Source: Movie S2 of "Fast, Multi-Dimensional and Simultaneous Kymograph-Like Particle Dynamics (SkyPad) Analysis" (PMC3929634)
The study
The authors wrote an algorithm that takes the coordinates of tracked particles and calculates speed, time in motion, pauses and persistence. They compare it with hand-drawn kymographs and with averaged instantaneous speeds, using nuclei in cultured muscle cells as test particles.

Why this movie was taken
It supplies the three example tracks for analysis of movement in two dimensions. The cells are C2C12 mouse muscle cells, differentiated into multinucleated myotubes in low-serum medium; no drug or other treatment is mentioned. Green is nuclei (GFP-H1 in the paper's other example; the label is not restated for this movie), over a grey transmitted-light image. Three panels from separate time-lapse movies sit side by side, labelled Particle 1, 2 and 3. In each, one nucleus is marked by a coloured dot and its trajectory is drawn (blue, green, red from left to right). The printed clock runs from 00:00 to 21:40, probably hours:minutes. Frame interval is not stated for this movie (20 min for the kymographs); the file may repeat frames. No scale bar.

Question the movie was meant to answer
How does each of the three marked nuclei move over time, and do their patterns of movement differ?

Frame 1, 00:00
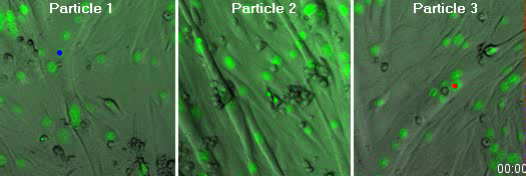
These cultures are C2C12 muscle cells partway through building muscle fibres: low serum takes myoblasts out of the cell cycle, and they align and fuse into long myotubes that share many nuclei. The nuclei carry the fluorescent label, probably GFP-tagged histone H1 on chromatin, while transmitted light shows the cell bodies. In other work on myotubes, microtubules growing from the nuclear envelope, with kinesin-1 and dynein, push, pull and rotate nuclei along the fibre and eventually space them out. A nucleus can also be carried passively when an unfused cell crawls or a myotube bends or contracts. The tracks will test how steadily each chosen nucleus travels, pauses or turns.

At the start, differentiation is well under way but mixed. Long, roughly parallel myotubes cross the second culture, and in the third the marked nucleus sits in a loose group that seems to lie along a broad, pale myotube. The first marked nucleus lies among scattered nuclei where cell borders are faint, so its host could be a myotube or a single cell. The second has no distinguishable marker yet. Dark, granular clumps are probably dying or detached cells, common in low serum. No motion can be judged yet.

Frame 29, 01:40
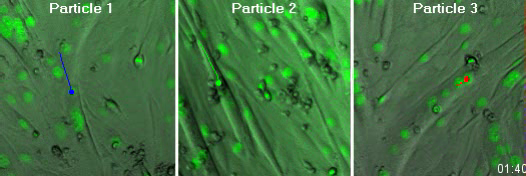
All three marked nuclei have moved, but in different ways. The first goes slowly until about 00:40, in a burst by 01:00, then with shorter steps, ending roughly four nuclear diameters away. Its path is nearly straight, and it passes a neighbouring nucleus that barely shifts, so drift of the whole field cannot explain the run. Faint borders leave open whether motors pull it through a myotube or a crawling cell carries it.

The second nucleus, now identifiable by its track, covers about the same distance but steadily, along a myotube's long axis toward a clump of dark, rounded cells. Such a path fits transport along the fibre's axially arranged microtubules, though the label cannot show them, and an unfused cell crawling along the myotube is possible.

The third advances briefly along its broad, pale myotube, then almost stops after about 01:00. Opposing motor forces or crowding by nearby nuclei could hold it. Beyond it, a branched cell withdraws its processes and rounds up, probably detaching or dying.

In the first culture, a smooth nucleus well away from the track condenses by 01:40 into a bar inside a newly rounded cell, probably an unfused myoblast at metaphase.

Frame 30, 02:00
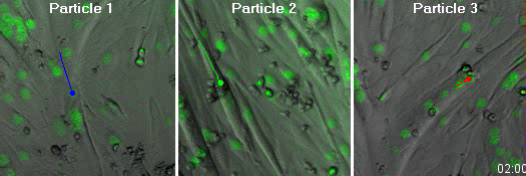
All three marked nuclei are now nearly stationary. The first has added only a tiny step to its long, straight run. This change of pace suits intermittent driving, in which motors disengage or opposing pulls balance, but a crawling cell that pauses would look the same. The second slows too, so its earlier steady progress was not constant, and the third stays close to its neighbours.

Movement has not stopped everywhere. In the second culture, two unmarked nuclei in the aligned cells appear to draw together from opposite directions while others nearby barely shift, which argues for local forces rather than stage drift. The weaker label there affects background and nuclei alike, so it is probably an imaging change and not histone loss.

In the first culture, the rounded myoblast divides: its single bar of condensed chromatin has become two compact masses, one in each half of a now two-lobed cell. A spindle separating chromatids in anaphase, followed by cleavage, gives that order; a dying cell would more likely break into uneven fragments. At least some cells in low serum are therefore still cycling and unfused. In the third culture, the rounded cell now lies against the marked nucleus, probably loosely attached above the myotube.

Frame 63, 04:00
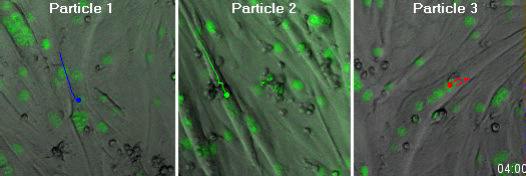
The three nuclei now behave differently. The first creeps slowly onward, its path bending slightly as it nears a nuclear cluster, so the 02:00 stop was a slowdown. The second pauses beside the dark clump for most of the interval, then resumes along the myotube between 03:40 and 04:00. Renewed motor pulling or release from crowding could explain this.

The third reverses, slowly at first and faster after about 03:20, returning toward a row of nuclei. Several of those seem displaced the same way while nuclei outside barely follow, so shifting myotube contents may carry it, although a change in the balance of opposing motors is equally plausible. The rounded cell slides along the myotube before the nucleus reverses, so it may be crawling and not simply dying.

In the first culture, the sister nuclei of the dividing myoblast move apart and become smoother by about 02:40 as their cells flatten, completing the division within roughly an hour and a half of the metaphase bar. In the second, compact bright nuclei break into specks within the clump, consistent with apoptosis. The brief label loss at 03:40 affects all cultures and is an imaging change.

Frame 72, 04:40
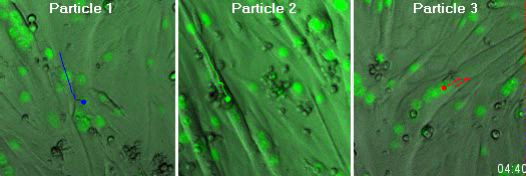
The first marked nucleus turns away from its long axis, so the slight bend seen at 04:00 has become a sharp corner. It now creeps sideways along the near edge of the nuclear cluster. The cluster shifts a little the same way, while nuclei and debris farther off barely move, so local movement of the host or its neighbours may contribute. Crowding could block the forward path, or motors could engage microtubules with another orientation. A crawling cell steering around an obstacle would also fit.

The second nucleus takes only a short further step along the myotube, so its renewed run is already slow. The third continues its reversal and draws closer to the row of nuclei. The row shifts slightly with it, which supports shared movement of myotube contents without excluding motors. The rounded cell travels farther and faster in that direction, strengthening the case that it moves independently over the myotube. The label brightens across background and nuclei, most strongly in the second culture, so this is not new histone expression.

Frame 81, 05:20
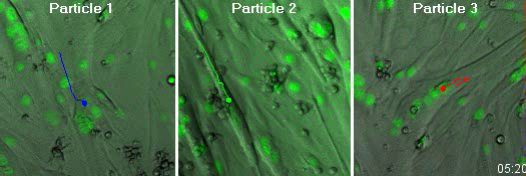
All three marked nuclei are now close to a standstill. The first nucleus's sideways turn has stalled beside the nuclear cluster after a small excursion that largely reverses by 05:20, so crowding or balanced opposing pulls could be holding it. Its neighbours still move: one unmarked nucleus above it keeps heading away, while another comes up past the cluster's flank toward it. This makes a field-wide pause unlikely.

The second nucleus stays beside the dark clump, so its run after 03:40 was only a short burst. In a slender cell or myotube nearby, an unmarked nucleus travels along the long axis while a round nucleus next to it shifts the opposite way, again indicating local forces.

The third nucleus has ended its reversal at the row of nuclei, which also settles, consistent with shared movement or contact with the row. A rounded cell alongside keeps moving and elongates, suggesting that it is alive and motile. Elsewhere in that culture, one spindle-shaped cell brings its nucleus up beside that of another, so the new pair there comes from arrival and not division.

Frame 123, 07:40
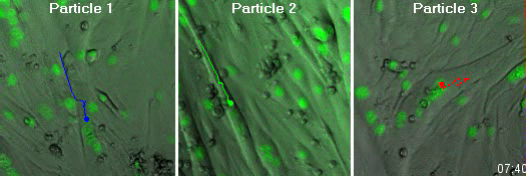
The first marked nucleus has escaped its stall. It hovers until about 06:00, then advances steadily from 06:20, turning back close to its original heading. Ahead of it, the compact cluster moves the same way and stretches into a single file, with the marked nucleus closing on its rear. A nucleus behind follows along nearly the same route, while one alongside barely shifts. The crowd moving off probably reopened the path, and the file suggests a shared, narrow host such as a myotube, although nuclear alignment alone does not prove fusion.

Beside that route, a slender cell divides. It rounds up by 06:40 with a compact chromatin mass at each end, and by 07:00 two small, separate nuclei lie in its place, the pattern of anaphase and cleavage in an unfused myoblast.

The second and third nuclei remain paused, with only small steps or jitter beside the dark clump and the nuclear row. Near the second, a bright, granular nucleus travels away along a slender cell or myotube until about 06:20, then returns. Such reversals fit competing motors, but a cell crawling back and forth on top would look alike.

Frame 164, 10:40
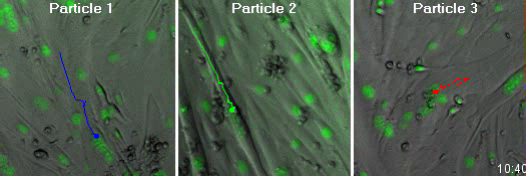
The first marked nucleus keeps its direction but loses speed: it advances quickly until about 08:20, then creeps behind the single file of nuclei, which moves the same way. This supports shared transport or flow in one narrow host, with the nuclei ahead perhaps setting the pace. Nearby, a rounded cell with a labelled nucleus stretches into a spindle and travels roughly parallel, so active crawling in this culture remains a rival explanation for nuclear displacement.

The second nucleus creeps only slightly along its myotube. Elsewhere in that culture, two unmarked nuclei pass each other in opposite directions along the aligned cells, and a nucleus in the slender cell moves steadily away after 08:20, probably the granular one reversing again. Bulk drift cannot produce these opposed paths.

The third nucleus slowly resumes its backward course after about 09:00, so its halt at the nuclear row was a pause. Close by, a spindle-shaped cell divides: at 10:00 its nucleus is smooth, by 10:20 the cell is round with condensed chromatin, and by 10:40 there are two compact, bright bodies side by side. Cycling, unfused myoblasts therefore lie beside the myotube nuclei here too.

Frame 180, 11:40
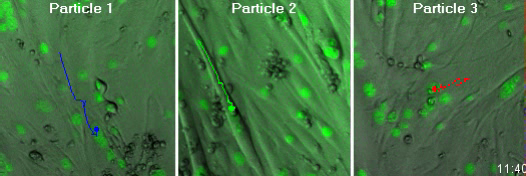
The first nucleus turns back along its long axis: after creeping behind the file, it backs away in small, even steps from 11:00 to 11:40. The leading members of the file spread farther apart along the original direction, so the group no longer moves as one. This weakens the idea of simple shared flow; a local shift in motor balance or elastic recoil of the host could pull it back. Nearby spindle cells contract and curl, so active cells remain a possible source of displacement.

The second and third nuclei barely move, so the third's backward course has already faded. In the second culture, a bright elongated nucleus leaves its larger, rounded neighbour, fastest between 11:00 and 11:20, travelling along the aligned cells by transport or crawling.

Near the third nucleus, the two compact daughters of the divided myoblast flatten, dim and move apart along the axis of the aligned cells, as chromatin decondenses and the cells respread. The dimming at 11:20 and brightening by 11:40 affect all cultures, so they are imaging changes.

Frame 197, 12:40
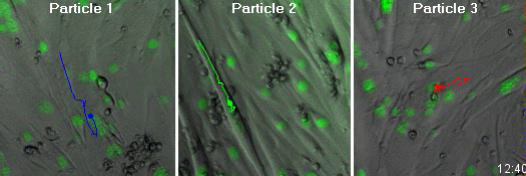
The first marked nucleus turns its brief backing-up into a sustained retreat, fairly steady but slightly slowing by 12:40. The nuclei of the file behind its turning point also shift backward, while a nucleus alongside barely moves. That weakens the 11:40 suggestion that the file had stopped acting as a group: a host myotube recoiling, or contents flowing back, now looks plausible, although motors on several nuclei could reverse too.

The second nucleus takes its first small backward step after 12:00, when balanced pulls may have tipped. Elsewhere in that culture, two neighbouring nuclei draw closer from opposite directions, and a bright nucleus leaves a dark cluster after 12:00 and travels along a slender cell, by transport or crawling. Such opposed paths again need local forces.

The third nucleus makes only a tiny forward shift around 12:20. Nearby nuclei and rounded cells move slightly the same way, suggesting passive carriage by the underlying myotube. The dimmer label in the second culture affects background too, so it is an imaging change.

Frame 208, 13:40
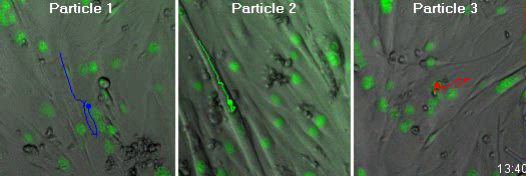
The first marked nucleus keeps retreating, quickly at first, slower around 13:20 and faster again by 13:40, and is now almost back at the corner where it stalled earlier. A nucleus just beside it slides the opposite way, so recoil of one shared host, favoured at 12:40, cannot explain both; they may sit in separate cells or be pulled by opposing motors.

The second nucleus still hardly moves beside its clump, yet unmarked nuclei in the same aligned cells travel both ways. Two move together past the other dark clump, fastest after 13:20, while a nucleus on that clump's other side heads the opposite way. The clump's upper part opens away from the rest, probably debris carried passively on moving cells.

The third nucleus slips back by 13:00, cancelling its small forward shift, then steps sideways to its track by 13:40, which suggests jostling more than axial transport. Above it, a small cell keeps a long, thin process stretched across the culture. The process has been there for hours and shows more sharply after 13:00, so it marks a lasting contact or anchor more than new spreading.

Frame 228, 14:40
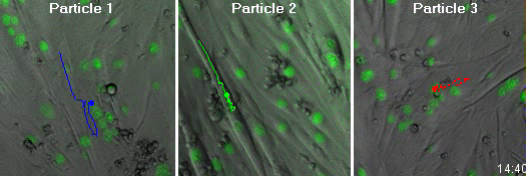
The first marked nucleus comes to the end of its long retreat: it creeps back until about 14:20, then stops beside its old corner and takes only a short sideways step by 14:40. Just behind its turning point, one unmarked nucleus moves on in the original forward direction while another moves back past it. These opposed paths further weaken recoil of one host and fit separate cells or competing motors. Nearby, the spindle cell that had hung like a stalk from the rounded cell draws its nucleus up beside it and flattens, leaving the rounded cell standing alone.

The second nucleus waits until about 14:20, then makes its clearest backward step along the myotube, as if its balanced pulls had tipped. Unmarked nuclei again travel both ways along the aligned cells. One slides steadily into the outline of the other dark clump, probably passing beneath debris that stays behind.

The third nucleus only jitters. Farther along that culture, an elongated group of nuclei becomes more compact, perhaps because its host cell shortens.

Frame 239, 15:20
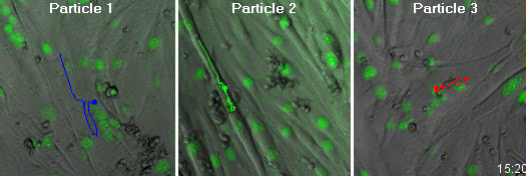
The first and second marked nuclei make short moves and the third only jitters, so all three remain in a low-activity phase. The first edges sideways toward the nuclei of the file, mostly by 15:00, and does not resume its long axis; crowding or balanced pulls could hold it. Elsewhere in that culture, two unmarked nuclei draw together beside dark debris, one travelling much farther than the other, as fused or single cells might allow.

The second nucleus waits until after 15:00, then takes another backward step along the myotube. Two waits, each ended by a step the same way, suggest intermittent motor engagement more than steady creep, though host-cell movement could do the same.

Unmarked nuclei there still travel both ways along the aligned cells. The one at the other dark clump shifts backward, and debris now notches its outline, strengthening the view that it passes beneath. The clump's two arms open further, probably dragged by cells below. The bright flash at 15:00 affects every culture, so it is an imaging change.

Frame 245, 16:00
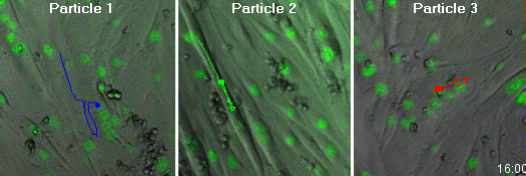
The second marked nucleus takes a third backward step along its myotube by 15:40, then stops until 16:00. Repeated steps the same way, separated by waits, strengthen the case for intermittent driving, perhaps by motors that engage in bouts, although movement of the host could still carry it. A bright nucleus appears near the start of its track, possibly approaching along the same myotube.

Elsewhere in that culture, a round nucleus waits in the swollen end of a slender cell until 15:40, then slides along the cell's axis, leaving a dark rounded body behind. The separation suggests transport within the cell, or a nucleus moving beneath attached debris. Its neighbour shifts steadily the opposite way, so drift cannot explain both.

The first marked nucleus only edges closer to the file, and the third jitters. Near the first, the rounded cell becomes more lobed with separate bright spots, fitting either apoptotic break-up or late division. The label dims in all cultures at 15:40 and recovers, an imaging change.

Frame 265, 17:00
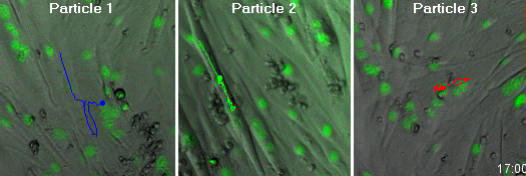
The second marked nucleus keeps moving backward along its myotube in small bouts: it steps by 16:20, waits until 16:40, then shifts slightly again by 17:00. Repeated pauses without a change of direction still suggest intermittent motor pulling, though host-cell movement could do the same. The third nucleus, long jittering, now creeps forward along its old track by about half a nuclear diameter, mostly by 16:40.

Elsewhere in the second culture, a smooth, oval nucleus present at 16:00 collapses by 16:20 into a compact, bright speck within a shrunken, dark body, which stays compact through 17:00. Chromatin that remains in one condensed mass fits apoptosis better than mitosis. Other nuclei travel both ways along the aligned cells, again excluding drift. The nucleus at the other dark clump slips sideways and its outline becomes whole again, which supports debris lying over it.

The first marked nucleus creeps sideways toward the file without regaining its long axis. Beside it, the lobed cell becomes a single round body and its label dims, with a small bright body now just below. This makes division less likely and favours death, though rolling or a focus change could contribute.

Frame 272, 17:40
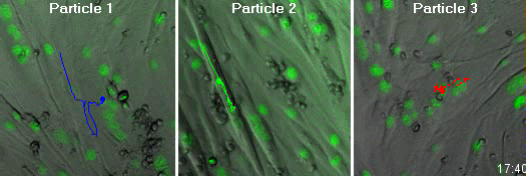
The second marked nucleus breaks its run of backward bouts: it waits until about 17:20, then slips slightly forward along its myotube. The step is small, but it suggests that the balance of opposing motor pulls has shifted; movement of the host cell could also cause it.

Elsewhere in that culture, traffic remains two-way. The large granular nucleus, its smaller companion and the round nucleus of the slender cell all travel backward, faster after 17:20, in bouts like those of motor transport or crawling. Several nuclei nearer the middle of the field head forward. The one at the other dark clump slides out of the gap between its arms while the debris barely shifts, again indicating that it moves independently of the clump.

The first marked nucleus stops edging toward the file and turns to step roughly parallel to its old retreat, mainly after 17:20, so its sideways creep was not sustained. The third only jitters. The label dims in all cultures at 17:20 and recovers, an imaging change.

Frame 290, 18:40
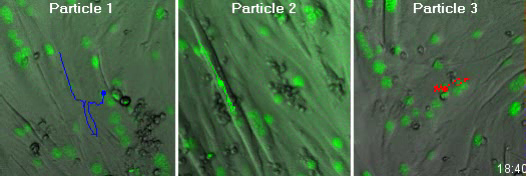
The second marked nucleus turns its small forward slip into a forward bout: it waits until about 18:00, steps along the myotube by 18:20, then stops again. Two forward steps after a long backward series support a shift in the balance of opposing motors, though host-cell movement could still carry it.

Traffic at the other dark clump makes local forces clearest. A round nucleus travels forward against the clump's edge, slowing gradually, while another on its opposite side moves backward, fastest between 18:00 and 18:20. The debris barely follows either. The granular nucleus and its companion keep moving backward, the granular one again faster.

The first marked nucleus creeps on roughly parallel to its old retreat, mainly after 18:00, while members of the file shift the other way, so the two are no longer moving together. An unmarked nucleus nearby also moves backward and becomes elongated, as if squeezed within a narrow, perhaps crawling, cell. The third nucleus edges slightly farther forward along its old track, continuing the creep seen by 17:00, and the rounded debris just beside it shifts the same way, which hints at passive carriage by the myotube.

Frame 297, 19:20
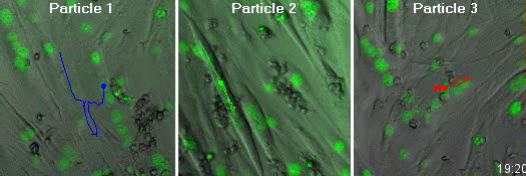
The most striking change is cell death in two of the cultures. In the second, a smooth, round nucleus beyond the other dark clump is still intact at 19:00, but by 19:20 a dark, granular body with one compact bright spot occupies its place. Another cell lower in that culture undergoes a similar change by 19:00. Abrupt chromatin compaction with cell shrinkage fits apoptosis, although a floating dead cell landing over the first nucleus could look alike. Beside the first marked nucleus, the rounded cell loses its smooth outline after 19:00, leaving granular fragments with bright specks, which strengthens the case for death over division.

The first marked nucleus keeps backing away at a fairly even pace, beginning before that break-up, so the collapse did not start its movement. The second and third stay paused. At the other dark clump, the forward-moving nucleus stops and slips slightly back, while its opposite neighbour continues backward, again showing locally controlled traffic.

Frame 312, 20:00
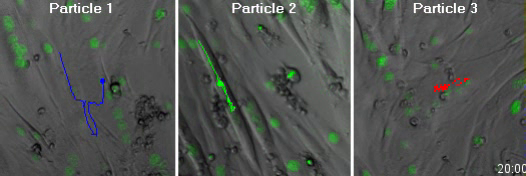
An unfused myoblast now appears to enter mitosis beside the other dark clump in the second culture. Its smooth, round nucleus condenses into a compact, irregular mass by 19:40 while the cell is still spindle-shaped with a thin tail. By 20:00 the tail has been drawn in, and the cell is round with its chromatin in a short bar. This order fits prometaphase, then alignment on a metaphase plate. Apoptotic compaction is possible, but the smooth outline and bar shape favour mitosis; separation into two masses would settle it. If so, this nucleus belonged to a single cycling cell, so crawling could explain some of the traffic seen at the clump.

The first marked nucleus keeps backing away but slows. Beside it, the granular cell rounds up again around a compact bright spot, so 19:20 was not its final break-up, though death remains likely. The second and third stay paused. Background and nuclei dim together in all cultures, an imaging change.

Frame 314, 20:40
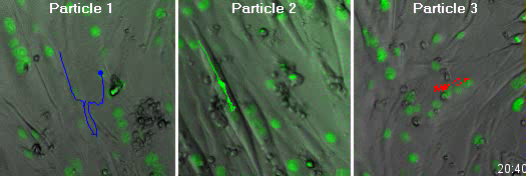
The myoblast at the other dark clump in the second culture appears to complete mitosis. By 20:20 its single bar of chromatin has become two compact masses in adjoining rounded bodies, separated roughly at right angles to the bar. That is the geometry expected when a spindle parts chromatids in anaphase and the cell cleaves, so it strongly supports the metaphase reading at 20:00 over apoptosis. A long, thin process on the upper daughter is probably a retraction fibre or the start of respreading. By 20:40 that daughter looks rougher and dimmer than its sister, through spreading, focus or early damage.

The first marked nucleus keeps creeping back until 20:20, then moves nearly three times faster and veers slightly from the granular cell. That cell stretches into an irregular shape after 20:20, around compact bright chromatin, suggesting repeated blebbing in a dying cell. The second nucleus slips slightly forward by 20:20 and pauses; the third holds its place. Above the third, a spindle cell at the edge of that culture rounds up by 20:40 around condensed chromatin, its long process still attached, probably entering mitosis. The brightening at 20:20 includes background, so it is an imaging change.

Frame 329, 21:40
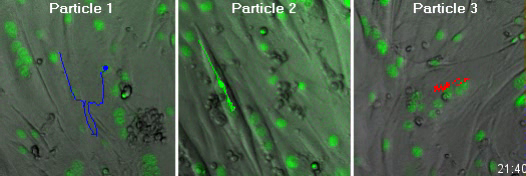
The suspected division at the other dark clump in the second culture is now well supported. The two compact masses separate in opposite directions along the aligned cells by 21:00 and continue apart, becoming smoother, rounder nuclei by 21:20–21:40. This fits chromatin decondensing as daughters respread and crawl off. The upper daughter's rough, dim look at 20:40 was therefore not lasting damage. The clump's arms stay behind as separate debris. The rounded cell at the edge of the third culture divides too: two compact nuclei lie apart by 21:00 and stay paired, one still on its long process.

The first marked nucleus sidesteps toward the granular cell by 21:00, then resumes slow backward creep, so its earlier veer away was brief. That cell still holds a compact bright spot, consistent with dying. The second nucleus shifts only slightly back and forth. The third steps forward again by 21:40.

Over the movie, the first nucleus makes long runs with turns and reversals, and the second moves along its axis in bouts between long pauses. The third makes a short excursion, reverses past its start, then after 15:00 regains just over one nuclear diameter in small steps. The tracks alone cannot separate motor transport from carriage by cells.

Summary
Differentiating C2C12 cultures combine fused myotubes with unfused, motile myoblasts, some of which still divide. In other work, microtubules, kinesin-1 and dynein move myotube nuclei (PMC8500715); here only the movement is visible, and crawling or deforming host cells could also produce it.

The first nucleus runs nearly straight, turns at 04:40 and stalls beside a nuclear cluster by 05:20. It advances behind a file of nuclei from 06:20, turns back from 11:00 and retreats until about 14:20. It then edges sideways and, from about 17:20, backs away along a new line. The second travels along its myotube, pauses for hours beside a dark clump, steps backward in bouts from about 14:20 to 17:00, then slips forward. The third advances briefly, reverses, settles among other nuclei, drifts back a little more by 11:20, and after 15:00 creeps forward by just over one nuclear diameter.

Neighbouring nuclei often move in opposite directions, which points to local forces. Meanwhile, several cells probably die, and at least five myoblasts appear to divide, with divisions in every culture.

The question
The patterns differ clearly. The first nucleus roams in two dimensions, with long runs, sharp turns and reversals; at 21:40 it lies about five nuclear diameters from its start, roughly half its greatest distance. The second stays on one axis, moving in bouts between long pauses; it goes out as fast as the first, then gives back about two-fifths of its run. The third stays within a few nuclear diameters: out, back past its start, then slowly forward. The frames at 05:20, 13:40, 17:40 and 21:40 show this best.

The movie answers the descriptive question clearly but the comparison only partly: speeds lack a scale, positions come every 20 minutes, each pattern rests on one nucleus from a separate culture, and some small steps may be tracking error. It does not show what drives the movement.

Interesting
1. Myoblasts keep dividing in low serum: in the first culture at 01:40–02:40 and 06:20–07:00, in the third at 10:20–10:40 and 20:40–21:00, and in the second at 19:40–20:20. In each, one nucleus in a rounding cell gives way to two compact masses. These cells may never have left the cell cycle. Confidence is high for division, low for the cause. EdU, phospho-histone H3 and myogenin staining would test this.

2. The first nucleus follows a file of nuclei (06:20–10:40), and some of the file retreats with it (11:40–12:40), but an adjacent nucleus slides the opposite way by 13:40. Coupling could come from a shared host, crowding or common microtubules. Confidence is moderate for coordinated movement, low for mechanism. A membrane label would show who shares a cytoplasm; cutting microtubules locally between nuclei would test coupling.

3. The second nucleus keeps its direction across several pauses (14:20–17:00) before slipping forward, whereas the third's late forward creep is shared by adjacent nuclei and debris. The second may be pulled by motors with a directional bias and the third carried by its myotube. Confidence is low, with few steps. Faster imaging of many nuclei with labelled microtubules, plus kinesin-1 or dynein knockdown and a host-cell outline, would separate bias from chance and carriage.

